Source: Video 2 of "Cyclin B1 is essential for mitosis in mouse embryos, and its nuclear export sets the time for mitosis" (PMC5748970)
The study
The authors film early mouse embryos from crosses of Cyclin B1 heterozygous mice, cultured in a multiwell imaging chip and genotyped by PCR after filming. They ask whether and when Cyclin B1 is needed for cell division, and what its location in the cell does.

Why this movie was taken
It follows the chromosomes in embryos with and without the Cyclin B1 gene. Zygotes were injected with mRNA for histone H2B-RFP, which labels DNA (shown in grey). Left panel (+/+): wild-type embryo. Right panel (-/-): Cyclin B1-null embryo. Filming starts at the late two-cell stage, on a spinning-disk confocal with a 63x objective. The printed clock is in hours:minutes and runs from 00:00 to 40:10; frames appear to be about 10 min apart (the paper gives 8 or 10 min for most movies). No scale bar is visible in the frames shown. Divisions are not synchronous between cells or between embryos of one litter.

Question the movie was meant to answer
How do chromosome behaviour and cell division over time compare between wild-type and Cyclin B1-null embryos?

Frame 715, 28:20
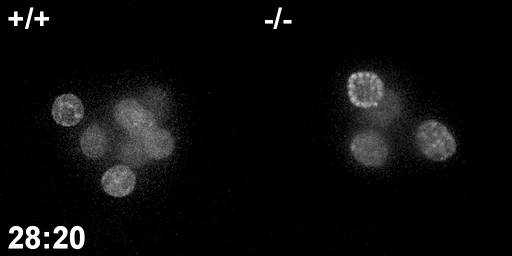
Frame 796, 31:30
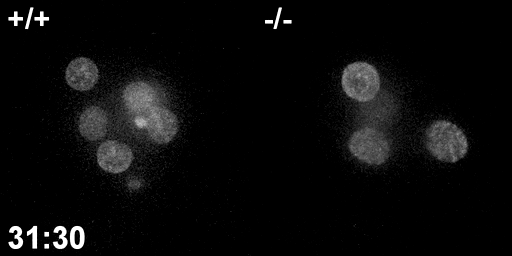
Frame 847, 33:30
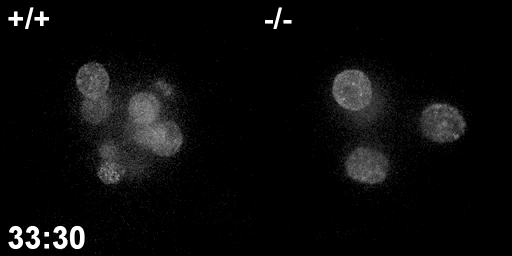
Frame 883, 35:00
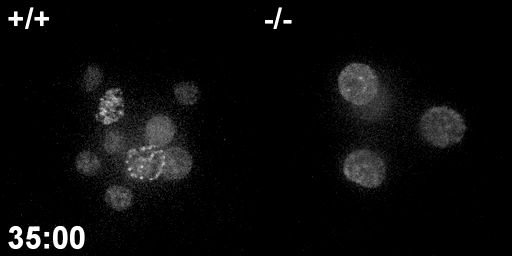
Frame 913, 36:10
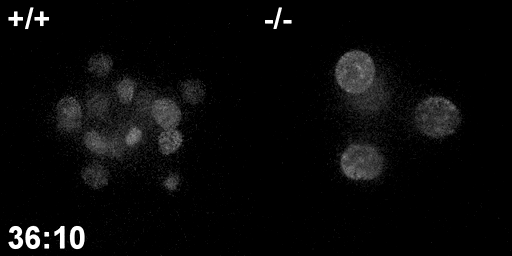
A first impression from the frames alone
A second null nucleus makes a weaker, longer and fluctuating condensation attempt. Seen: bright clumps and rim beads appear by 29:50, soften partly near 31:20-31:30, sharpen again at 31:50-32:30, and persist in reduced form until about 34:40, all inside a closed outline. The first nucleus instead made one sharp attempt. Inference: kinase and phosphatase activity may hover near a threshold here, giving a partial or oscillating state rather than a switch. Drift of this nucleus through the optical section could produce some of the fluctuation.

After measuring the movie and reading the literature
Second arrested nucleus weakly condenses its chromatin
In one arrested mouse embryo lacking Cyclin B1, a second nucleus slowly builds up a weak, long-lasting partial packing of its DNA, as the paper already reports for such embryos; its single flicker is hardly larger than the wobble in normal resting nuclei and does not show an on-off cycle.

What cannot be tested comes first: an oscillating kinase state would need whole nuclear volumes, a Cdk1 sensor and several untreated null embryos. This movie gives one embryo and three in-focus null nuclei, and none of the four other movies opened holds an untreated H2B-labelled null.

The right-hand nucleus does change. Its H2B signal, smooth after arrest, becomes granular from about 24-26 h, with beads along the inner rim, inside a closed outline. Noise-corrected texture rises from 0.055 at 22-24 h to 0.099 near 29:10-30:10, and rim-bead contrast from 0.078 to 0.129. The upper-left nucleus is the positive control: its obvious condensation at 26:40-28:10 gives 0.119 and 0.214, and both fall back by 29-30 h. So two of three nuclei show an attempt, and the second is weaker and longer. Its end is not seen: texture is still 0.084 at 38-40 h, in a dim nucleus. Edge sharpness was falling at the onset, which argues against focus as the start, but it recovered from 28 h, and the nucleus elongated at 24-27 h, so view may contribute. Texture is also unspecific: ordinary interphase in the control nucleus reached 0.121.

The fluctuation occurred once, in one of three nuclei: a dip at 31:10-31:40 and a recovery by 32:10-32:40, stable to the measuring disc. Two tests went against an oscillation. All three wild-type interphase nuclei wobble in the same way, with a 40-min range of 17-19% of the mean against about 24% here. And the pattern after recovery matches the earlier one only at chance (0.37-0.39 against 0.38), as turning or depth change would give. Two results go the other way: the fall took place with the pattern retained (r about 0.7), and the rim beads dipped slightly too, though never to baseline. A mild true softening is therefore not excluded.

Partial condensation is the paper's own result. Text and Fig. 1C describe variable, transient rounds of incomplete condensation in five of six null embryos, cite this movie and show this nucleus speckled; residual Cyclin B1 or Cyclin A2 is suggested as the cause. Figs 2 and S2 show partial condensation under inhibitors, and Fig. 7I shows randomly fluctuating Cdk1 signal in nulls with tethered Cyclin B1. The nearest outside results are human cells lacking B cyclins and Greatwall signalling, which linger in prophase and revert, and PLK1-inhibited cells, which condense slowly for hours.

Conclusion: a real, weak, prolonged condensation in one nucleus, already reported in kind; the oscillation is unproven and its cause untested.

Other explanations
Readings of the DIP (sum about 100%): 
1) Turning or z-drift brings different chromatin into view, about 50%. FOR: the pattern after recovery does not match the one before, at chance level; the nucleus changes shape and later dims. AGAINST: the fall itself happens with the pattern retained (30:00 v 31:30, r about 0.7), and the dip does not follow edge sharpness (-0.09) or brightness (-0.05); real re-patterning of chromatin would give the same mismatch. 
2) Ordinary texture wobble and noise, about 35%. FOR: 3 of 3 wild-type interphase nuclei wobble with similar autocorrelation and 17-19% range. AGAINST: N3's range, about 24%, is somewhat larger. 
3) Partial decondensation and recondensation near a kinase-phosphatase threshold, about 15%. FOR: contrast falls in a retained pattern, rim beads dip slightly and recover higher; the dip is not shared by N1 or N4 (r = 0.07, 0.00). AGAINST: single event, 1 of 3 nuclei; rim beads never return to the 0.078 baseline. 
Rivals for the RISE: S-phase or re-replication, about 3%: nulls end S phase with homogeneous PCNA (Fig. 2B; V6), but no PCNA was imaged here. Apoptosis, about 3%: no fragmentation to 40 h. Focus or turning alone, about 9%: see the points against above.

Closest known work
PMC5748970 (source, opened in part): nearest; same embryo and phenomenon, including variable degree between blastomeres. Left as new: only a texture measurement of the second nucleus, and an unproven dip. 
PMC7265243 (opened by passages): human cells lacking B cyclins plus Greatwall or ENSA/ARPP19 signalling stay prophase-like without envelope breakdown for a prolonged time, then revert to interphase; different cell type and an extra depletion. 
PMC11962124 (opened by passages): PLK1-inhibited cells condense progressively for up to 10-15 h with intact envelope and low Cdk1 activity; resembles N3's slow rise, different perturbation, no oscillation in the passages read. 
PMC5196020 (abstract only): two bistable switches at M-phase entry; background.

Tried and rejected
Missing tests that decide the oscillation claim and cannot be run here: whole-volume texture (no z-stack), a Cdk1 sensor, repeats in untreated null embryos. 
Half-maximum segmentation merged N1 with N2; its N1 areas and rim ratios were discarded, and its edge-sharpness measure failed, replaced in a check. Spot counts were noise-limited. Raw coefficient of variation rose with dimming, so a noise floor was subtracted. A first wild-type control was roughly tracked and is replaced by a check, which went against a special fluctuation in N3. N4's late rise (0.049 to 0.089, 32-40 h) is not claimed as a third attempt, because its edge sharpness rises too. Treated nulls in V3 and V7 were not used as repeats.

